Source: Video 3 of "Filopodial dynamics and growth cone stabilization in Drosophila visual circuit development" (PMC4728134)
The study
The authors culture eye-brain complexes from Drosophila pupae in a closed imaging chamber and film R7 photoreceptor growth cones in the medulla by 2-photon microscopy, over long periods and at high speed.

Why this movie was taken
To record filopodia on the same growth cones at several pupal stages. No mutant is named for this movie. All photoreceptors carry membrane-tagged myr-mRFP (red on the title card); a sparse subset of R7 cells carries membrane-tagged CD4-tdGFP (green on the title card; GMR-FLP, MARCM). Imaging began at P + 28% (percent of pupal development) and lasted 20 h, alternating slow imaging of the general structure (every 30 min) with fast, higher-resolution imaging of two growth cones (every 1 min, 1 h periods) at P + 28%, P + 40% and P + 55%. The closing frame shows three labelled pairs, one per stage, in an orange-yellow colouring, presumably the GFP signal. It is a fading end card, so brightness there may not be signal. No clock or scale bar is visible in the frames checked.

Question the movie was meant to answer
How do the filopodia of individual R7 growth cones behave from minute to minute, and does this differ between the stages?

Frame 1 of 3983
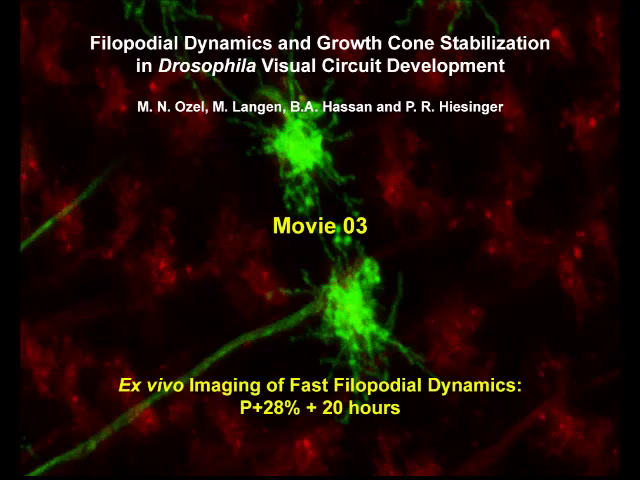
The R7 photoreceptor is a colour-sensing neuron whose axon runs from the eye into the medulla, where it must settle in one column and one layer and later form synapses there. Its tip is a growth cone: a central body that sends out filopodia, thin protrusions that in growth cones generally are extended by actin polymerization and withdrawn by retrograde flow and disassembly. They let the cell sample its surroundings and may help anchor it or find partners. CD4-tdGFP marks the membranes of a few R7 cells, so single filopodia stand out, while myr-mRFP outlines the surrounding photoreceptors. Following the same growth cones at one-minute intervals at P + 28%, P + 40% and P + 55% will test whether filopodial behaviour changes as the terminal matures.

Here two R7 growth cones already have compact, membrane-rich bodies with many fine, branched filopodia radiating from them, and an axon shaft joins one of them. Some processes reach into the space between the two cells, although a projected view cannot show whether they touch. Rounded swellings and loops among them are probably filopodial tips or folded membrane. The terminals therefore look exploratory rather than smooth and settled, but this title image does not give its exact stage, and a still cannot show which filopodia are growing, retracting or stable.

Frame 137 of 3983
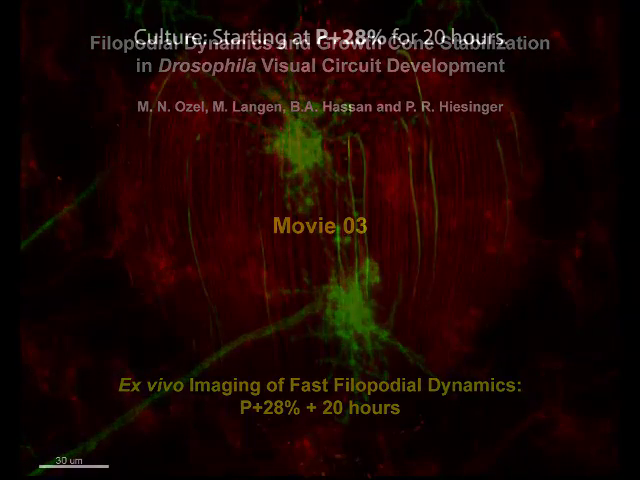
The photoreceptors of the cultured eye-brain complex now come into view as a population, at the start of culture at P + 28%. The myr-mRFP membranes form a dense array of nearly parallel strands, probably axon bundles on their way to the medulla. This order reflects the repeating units of the eye: in the fly visual system, neighbouring units send their axons to neighbouring columns, which preserves the visual map.

A few CD4-tdGFP-labelled processes, probably R7 axons, follow the same course for tens of micrometres by the 30 µm scale bar. They look smooth and unbranched, unlike the filopodia-covered growth cones, which fits a division between a shaft that carries material and a tip that explores. Their endings cannot yet be identified with confidence.

The two large growth cones kept the same filopodia before this view appeared, and they are fading only because the still title image dissolves, so no filopodial dynamics have been shown yet.

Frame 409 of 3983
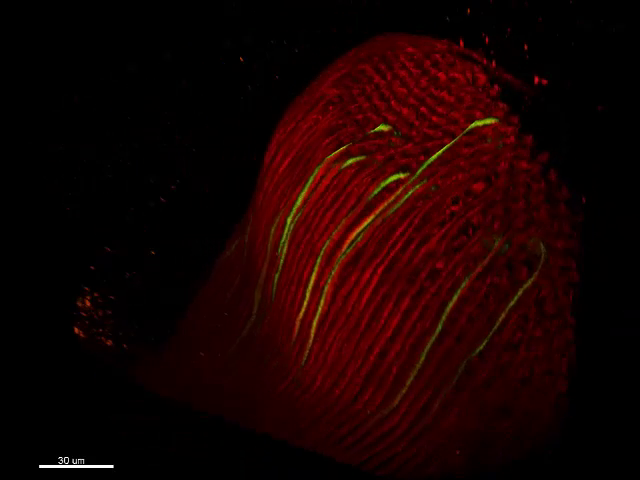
The photoreceptor axons now show their 3D arrangement: they form a curved sheet, gathered toward one narrow end and fanning out over a dome. The dome carries a regular lattice of myr-mRFP profiles, probably the medulla array, with each profile a column's bundle or terminals seen nearly end-on. The tissue itself held still; the sudden change in shape comes from turning the reconstructed volume, so no growth or bending occurred here.

Several CD4-tdGFP-labelled R7 axons run with their neighbours, then curve at the lattice and end there in short, slightly thicker tips or small looped membranes. This refines my earlier note, where their endings were unclear: these are probably where the axons leave the surface and dive into their columns, carrying the growth cones. The labelled cells are sparse and mostly well separated, which lets each filopodium be assigned to one cell. At this scale individual filopodia remain unresolved, so their dynamics are still untested.

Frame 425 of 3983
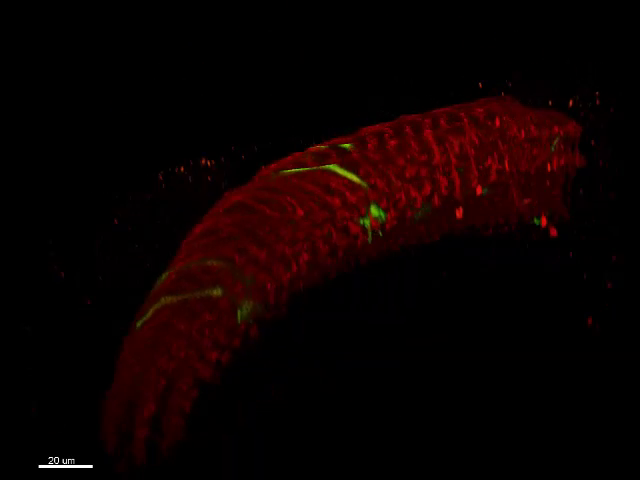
The R7 axons do not stop where they reach the medulla lattice: they turn inward and carry their growth cones below the surface. Seen from the side, the photoreceptor array is a curved shell with roughly parallel myr-mRFP columns crossing its depth. One CD4-tdGFP-labelled axon runs along the outer face, bends, and leads to an irregular growth cone with short projections near the inner side, roughly 20 µm from the bend in projection. A dimmer growth cone lies at a similar depth beneath another pair of axons, although its link to either is too faint to trace.

This supports the earlier idea that the axons dive into columns, but the thickened or looped "tips" were mostly bends, not endings. Similar depths fit layer-specific targeting; in flies, R7 normally terminates deeper than R8. The reconstruction is still being turned, so these growth cones were uncovered rather than newly extended, and filopodial dynamics remain untested.

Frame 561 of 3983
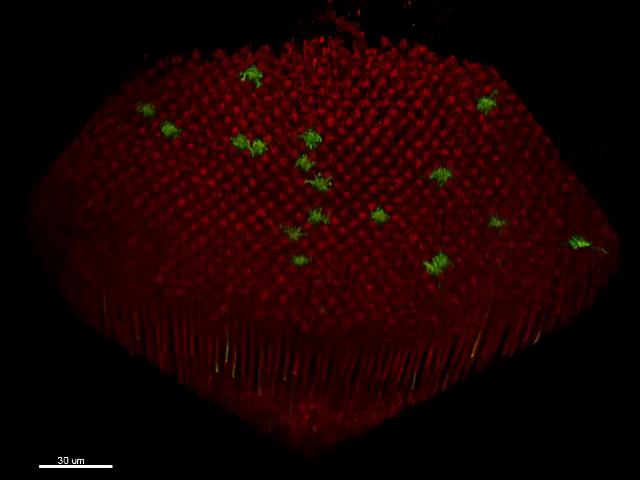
The R7 growth cones have already sorted into their own tier and, one per column, into a regular array. In side view, the movie's labels identify two tiers of myr-mRFP terminals, R8 outside and R7 inside. One CD4-tdGFP-labelled axon crosses the R8 tier as a narrow shaft and swells into a growth cone only in the R7 tier, with thin processes projecting sideways and deeper. This confirms the layer-specific targeting suggested earlier, but from other work these early tiers are temporary: R8 and R7 move on to their final layers at midpupal stages [PMC3398394]. Guidance and adhesion cues probably hold the cone body at this depth for now while its filopodia still probe beyond it.

Seen from the inner face, about 17 labelled growth cones sit scattered among the unlabelled R7 terminals. Each is a ragged, star-like patch wider than a column's myr-mRFP spot, so its filopodia probably reach toward neighbouring columns even though the body stays in one. Some neighbouring cones appear to meet, but projection leaves contact uncertain. Only the viewpoint changed, so whether these filopodia are transient or stable remains untested.

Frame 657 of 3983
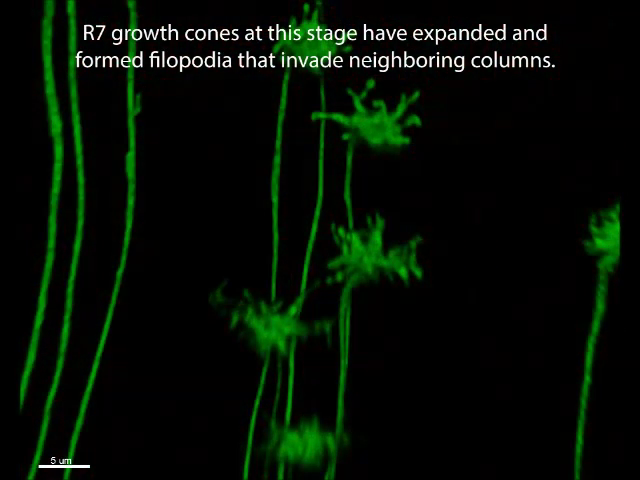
The R7 growth cones are exploring sideways from a fixed address: each body stays over its own column while its filopodia enter territory held by neighbours. One cone spans roughly 10 µm, about two column spacings, and its longest side process ends at an adjacent myr-mRFP terminal. This strengthens my earlier inference, and the movie's caption says the same. The unlabelled terminals also look ragged and star-shaped, so neighbouring R7s probably overlap, and something other than physical separation, perhaps adhesion or repulsion between R7s, must keep the bodies in place.

With myr-mRFP hidden, thin CD4-tdGFP axons lead to several cones and are almost bare apart from a short spur on one shaft. Protrusion is therefore concentrated at the terminal, presumably where actin assembly is most active. A faint, beaded process seems to bridge two cones, but contact is unproven. The filopodia keep the same shapes throughout, so this is still one moment; the expansion itself and any turnover remain unseen.

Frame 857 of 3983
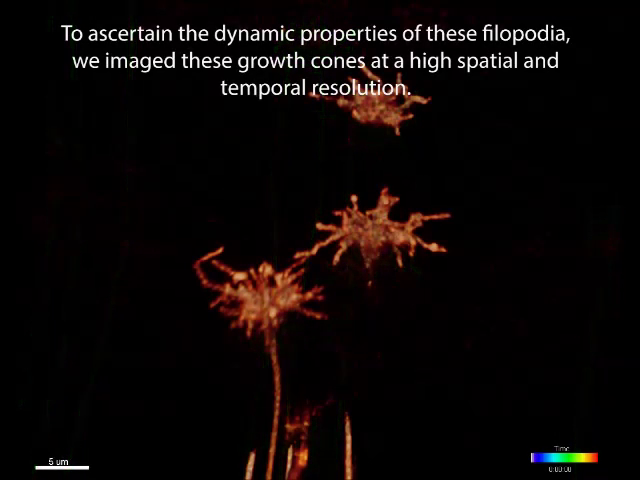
The R7 growth cones are still caught at a single instant, but their reach is greater than the coarser view suggested. A new, sharper recording of what appear to be the same cones opens with its clock at zero. In it, one body carries roughly ten or more separate filopodia, some forked and some ending in small swellings, and spans about 14 µm tip to tip. My earlier figure of roughly 10 µm probably missed the thinnest processes, although some could have grown between the two recordings.

The faint "bridge" between two cones now looks more like filopodia from both cells converging, so neighbouring R7s may be sampling each other's membranes, but touch remains unproven. Another filopodium bends sharply partway along, perhaps because its tip was deflected or held by surrounding tissue. The visible axon shaft stays nearly bare, again placing protrusion at the terminal. Growth, retraction and lifetimes are still unmeasured; this is the baseline for them.

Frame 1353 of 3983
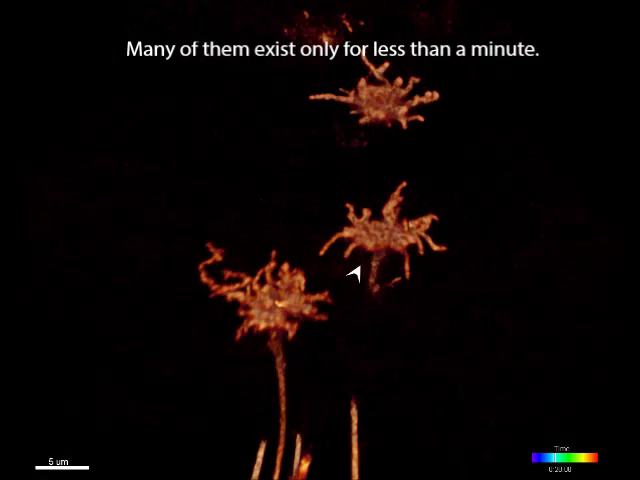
The R7 growth cones are constantly rebuilding their filopodia while their bodies stay put, the first real dynamics in this movie. The briefest life is marked by the arrowhead: a thin filopodium on the middle cone, beside its base, is absent at 18 minutes, present at 19 and gone at 20. With one sample per minute it lasted less than two minutes, which fits the caption that many exist for under a minute; others must fall between samples entirely.

Longer-lived processes turn over too. By 20 minutes at P + 28%, the middle cone had pulled back the filopodium that converged on its neighbour, opening a gap of about 2 µm, so any contact there was not lasting. A stubby protrusion on its opposite side had become a long filopodium by 14 minutes, then shortened slightly. Growth and withdrawal within one cell suggest that actin assembly and disassembly are controlled locally, filopodium by filopodium.

The neighbour's long, bent process persists but changes its curl, as if its tip were being deflected or tugged, while a side process on the far cone appears at 14 minutes and is gone by now. Such turnover lets a cell sample much territory without moving its body.

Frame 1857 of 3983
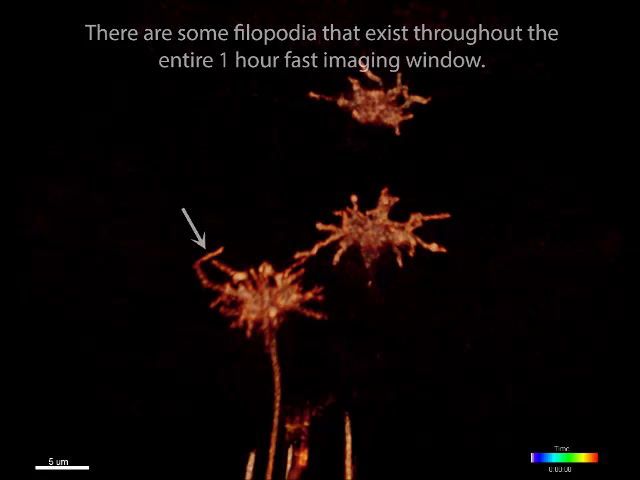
The R7 growth cones run filopodia with very different lifetimes side by side: many brief probes and a few long-lived processes. A second arrowhead follows one brief probe on the middle cone through its whole life. It starts as a bump at 34 minutes, is longest at about 36, and shrinks back into the body by 40 to 41, a life of about 6 minutes. The caption beside it says most filopodia last under 8 seconds, but this example outlives that many times over, and one-minute sampling could not measure such lifetimes; the caption probably means 8 minutes.

At about 30 minutes the cone with the visible shaft extended a filopodium to within roughly 1 µm of the middle cone's processes in projection, and had withdrawn it a few minutes later. The far cone's long side process, still present near 38 minutes, was lost later. Neither body left its place.

The arrowed bent filopodium persists, but by the end it is shorter, thicker and blunt-tipped, so long life does not mean rigidity. Probably adhesion or a better-stabilized actin core spares it while its membrane keeps remodelling.

The current frame's clock is back at zero, so the convergence between neighbouring cones is the same starting moment replayed, not a contact regained.

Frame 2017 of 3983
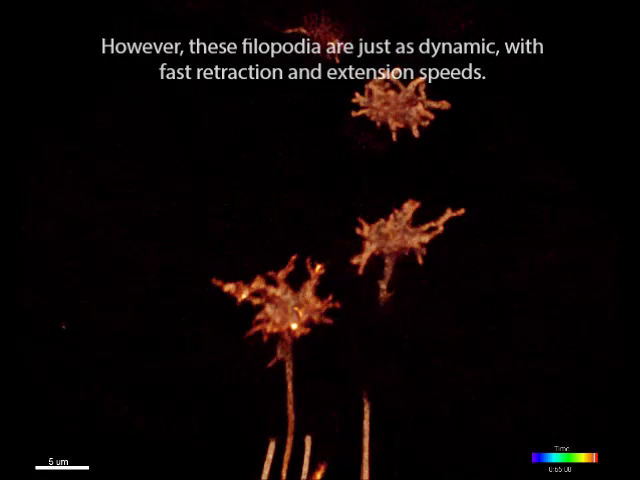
The long-lived R7 filopodia survive without being stable: they keep remodelling but never withdraw completely. In this replay of the P + 28% hour, the arrowed filopodium tightens from a bent hook into a loop by about 13 minutes, becomes straighter and shorter by 33, and ends as a thick, tapered process. This weakens my earlier idea of a better-stabilized actin core. More likely, assembly at its tip keeps rescuing it from retraction, or its base is retained. The caption adds that its speeds match those of other filopodia, which these views cannot measure.

The middle cone's filopodium stays within about a micrometre of its neighbour until about 15 minutes, then draws back to leave roughly 2 µm by 20, so even a prolonged approach can end without a lasting link. Its outer-side process lengthens over the same period and later shortens. Bright, membrane-rich spots appear in the shaft-bearing cone from about 11 minutes and grow until about 52, perhaps folded or internalized membrane recovered from filopodia. Near 50 minutes the shaft just behind this cone sends out a thin spur, so protrusion is not strictly confined to the terminal even at this stage. The cones and axons shift together, which indicates tissue drift rather than migration.

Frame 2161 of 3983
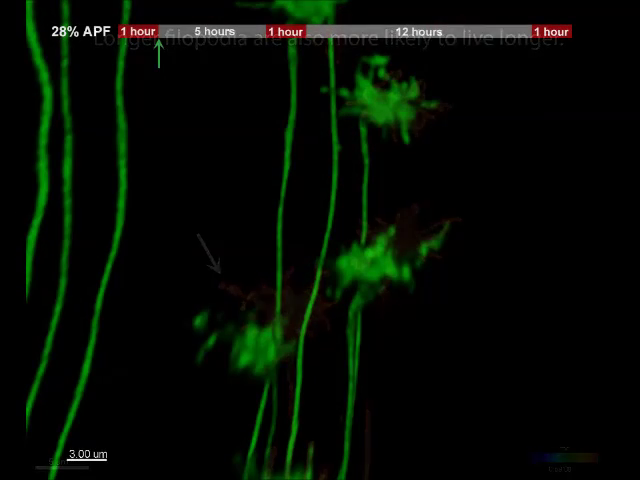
The R7 cells keep remodelling up to the end of the P + 28% hour, along the axon as well as at the terminal. The spur that emerged from the shaft behind one cone about ten minutes before the end lengthens to about 3 µm by 59 minutes, so the nearly bare shaft can make a filopodium of its own. Between 55 and 59 minutes, the arrowed filopodium changes into a beaded chain beside a sharply bent process, so it does not simply end thick and tapered as I noted. The middle cone's inner-side filopodium shortens and acquires a swollen tip, and its upright process thickens, while its long outer-side process stays extended and nearly straight. Swollen tips could be membrane gathered as a filopodium shortens, or coiled tips. The caption says longer filopodia tend to live longer; perhaps reaching farther needs sustained assembly, or simply more time, but one example cannot decide.

The record then moves to the 5-hour interval leading to P + 40%. What appear to be the same three cones still hold their places, and smooth axons now run continuously past them, so the earlier blunt axon ends were probably limits of the imaged volume. Imaging every 30 minutes can follow cone shape and position here, but not brief filopodia.

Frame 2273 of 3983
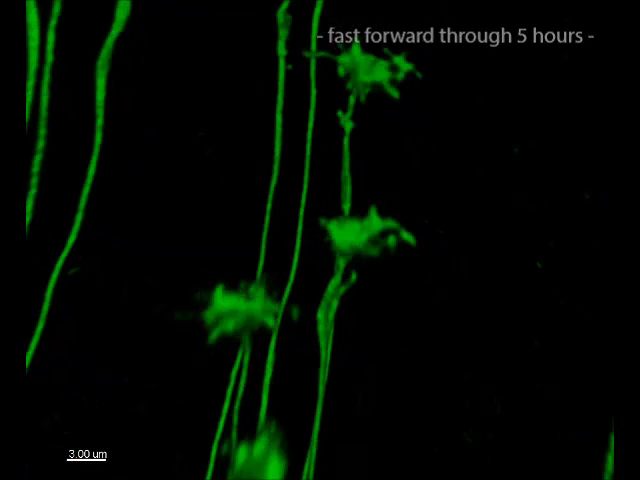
The R7 growth cones keep reshaping over hours without giving up their places, the slow counterpart of the minute-scale turnover. The view holds on one moment, then advances part-way through the 5 hours toward P + 40%. The far cone loses its prominent loop, and the middle cone's long outer-side process is replaced by a shorter, curved one, narrowing its span from roughly 9 to 7 µm. With 30-minute sampling, this could mark early compaction or simply which filopodia happened to be extended.

The axon shafts just behind the cones also change: three thicken locally, and small spurs or knobs form on them. The shaft spur at the end of the first hour was therefore not a lone exception; protrusion extends onto the axon behind several cones. The thickening may be membrane or cargo moving along the axon, or short-lived shaft filopodia. Cones and axons shift together as another labelled cone enters view, so the movement is probably tissue drift, not migration.

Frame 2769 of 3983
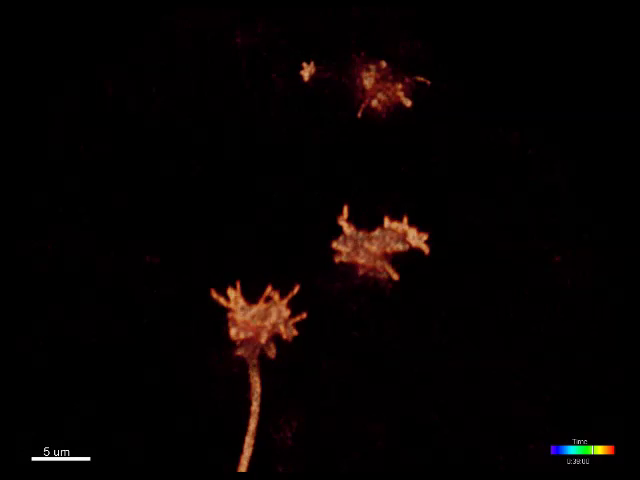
The R7 growth cones still turn over filopodia within minutes in the P + 40% session, but now mostly as short processes close to their bodies. Over 39 minutes, the shaft-bearing cone loses its curled process facing the middle cone; a straight, bright process grows from its opposite side from about 18 minutes and is gone by 39, when a crown of thin, straight filopodia has replaced the broad lobes. The middle cone's upright process does not retract once and for all: it reaches about 2 µm at 8 minutes, shrinks to a stub by 15, regrows to about 1.5 µm by 22 and is withdrawn by 31. A second one on the inner flank appears by 22 minutes, reaches almost 4 µm at 36, then loses more than a third of its length within about 3 minutes. Repeated rescue and collapse of single filopodia imply that assembly and retraction are switched within each one.

Both cones now span about 8 µm, against roughly 14 µm for one at P + 28%, and stay several micrometres apart. The caption says filopodial number has fallen only slightly, but protrusions reaching well beyond the body are clearly fewer, so shorter reach may precede loss of number; weaker tip assembly could limit extension. The middle cone's earlier 7 µm span therefore partly reflected sampling or resolution.

The swelling on the shaft disappears by about 26 minutes, confirming that such swellings are transient. The far cone's side process ends as an apparently isolated, star-shaped tip, probably joined by a neck too thin or dim to see.

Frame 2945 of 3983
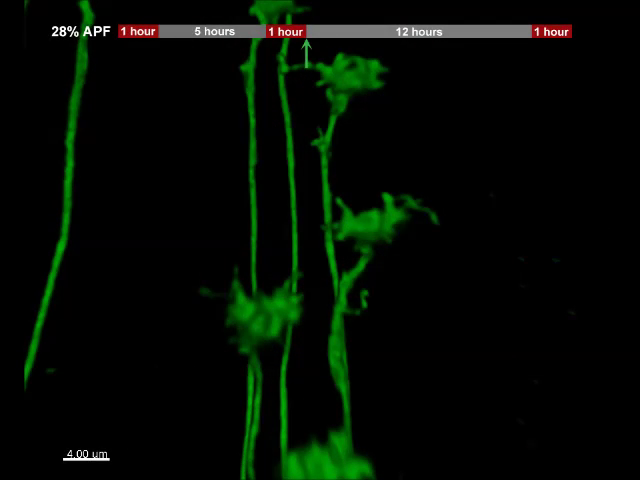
The R7 growth cones finish the P + 40% hour still extending and withdrawing individual filopodia. The shaft-bearing cone raises an upright filopodium to about 2.4 µm by 48 minutes, shortens it by 50, regrows it to about 2.7 µm by 52 and then draws it down to a stub by 59. While it regrows, a filopodium on the flank facing the middle cone is short; as it collapses, that one lengthens to about 2 µm. The middle cone's inner process lengthens, then shortens, while its outer-flank process persists but keeps bending. Neighbouring filopodia thus change independently, and one filopodium can be rescued part-way through retraction, again suggesting local actin control. A fresh knob on the shaft is gone minutes later, supporting my view that these are transient.

The slow view, paused at the start of the 12-hour interval, suggests a correction: the far cone's "isolated" tip lies about 6 µm from its centre, where a neighbouring labelled axon runs, so it could be a spur of that axon projecting into the imaged volume, or the cone's filopodium reaching it. Behind the middle cone, the shaft carries a hooked side process and a swelling, so protrusion extends along the nearby axon.

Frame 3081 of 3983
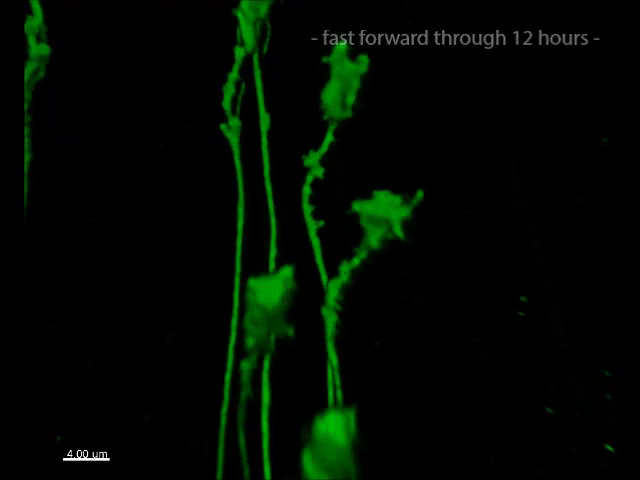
The R7 terminals are changing from sideways explorers into compact columnar endings during the 12 hours toward P + 55%. Long filopodia go first: the middle cone's outer-flank process and the hooked process on its shaft are lost relatively early, as is the thin link between the far cone and the neighbouring axon, so that contact, if real, did not last. Reshaping follows more gradually. The middle cone narrows from about 9 to 6 µm, processes included, while the far and shaft-bearing cones become roughly 4 µm wide and 7 µm long, stretched along their axons, though tissue tilt may contribute.

Because all the labelled cones compact, this is more than a sampling accident. The lengthening need not mean that the tips advance: in a side view of other R7 cells over similar stages, the same study reports that the tip never actively extended and a varicosity grew from the shaft just behind it (Video 5). A similar shaft swelling, with growth of the surrounding neuropil, probably contributes here while filopodial extension weakens. Protrusion does not cease: the shafts gain multiple short spurs and knobs. Individual knobs may still be transient, but the shaft's overall roughening persists, perhaps a prelude to contacts along the axon. Minute-scale dynamics are invisible here.

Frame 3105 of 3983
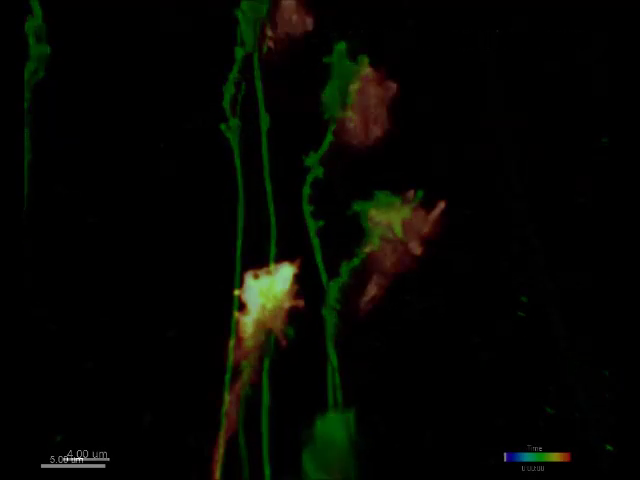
The R7 terminals are compact but not smooth at the start of the P + 55% hour: short protrusions still ring each body. The clock of the incoming faster recording reads zero and the slow view holds still, so no growth occurs here, and the paired outlines are the same cones in two recordings, not new neighbours.

The sharper view shows the shaft-bearing cone about 5 µm wide, filopodia included, with several stubby projections around a micrometre long. The middle cone keeps one thicker process pointing away from its neighbours. Against roughly 14 µm at P + 28% and 8 µm at P + 40%, this supports a progressive loss of reach, with limited extension more likely than a complete stop in protrusion.

Small unlabelled pits inside the shaft-bearing cone could be vesicles, or gaps where the folded terminal wraps other processes. Whether the remaining filopodia still turn over is untested.

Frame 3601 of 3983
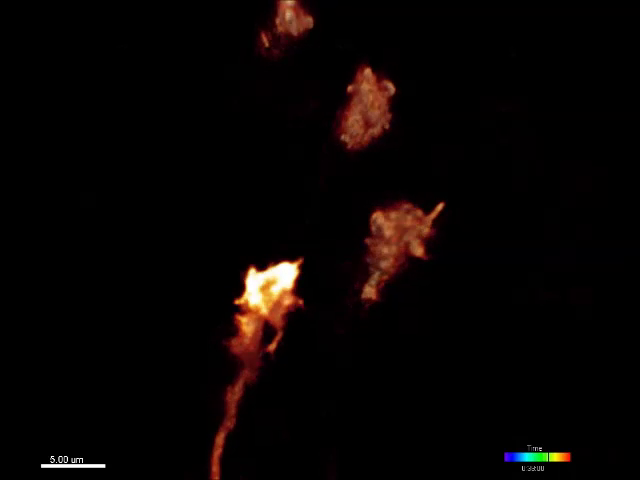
The R7 terminals have quieted by P + 55%: they start fewer filopodia, and those that remain change less. From one minute to the next the outline of each followed cone changes by only about 2 µm², roughly half the P + 40% value and about a quarter of that at P + 28%. Over 39 minutes, the middle cone keeps one straight filopodium on the flank away from its neighbours, while a small upright one beside it shrinks within the first few minutes, regrows by about 22 and is gone by 28. The far cone barely changes, keeping the same rounded knob. Protrusion has thus slowed without stopping, and as the caption reports a dramatic drop in number, initiation has probably fallen as well as reach.

The shaft-bearing cone keeps more processes than its neighbours. Short side filopodia present at the start lengthen and shorten through the first half hour and are mostly reduced by 37 minutes, while a process running back along its axon, already there at zero, is still present at 39 after changing shape. Its brighter CD4-tdGFP signal may make fine processes easier to see. Its small pits give way to a larger central gap, favouring folded membrane over vesicles.

The caption links this stage to second-stage layer formation, so the cells may be trading exploration for consolidation, though no synapses are shown.

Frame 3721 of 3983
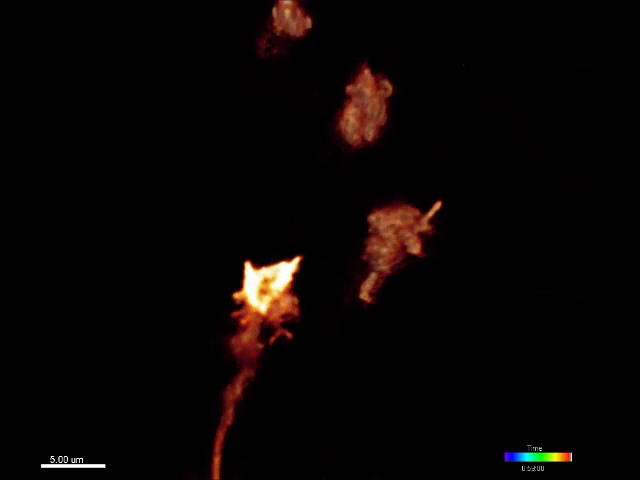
The R7 terminals finish the P + 55% hour mostly holding their shape, with a few short filopodia still cycling. The shaft-bearing cone raises a knob-tipped upright filopodium about 1 µm long a few minutes into this interval, keeps it for over ten minutes, then withdraws most of it in the last few. A fine filopodium facing the middle cone comes and goes faster, and the process running back along the axon persists until near the end, when it is shorter and forked. The middle cone holds its straight outer filopodium throughout, while a small stub on its opposite flank appears and disappears. The far cone keeps its knob.

The actin machinery therefore still works, which argues against wholesale failure after long culture, although subtler decline is possible. The caption calls this a general slowdown; probably fewer sites start filopodia and extension is curtailed, leaving some survivors unusually steady. Whether these become synaptic contacts is not shown.

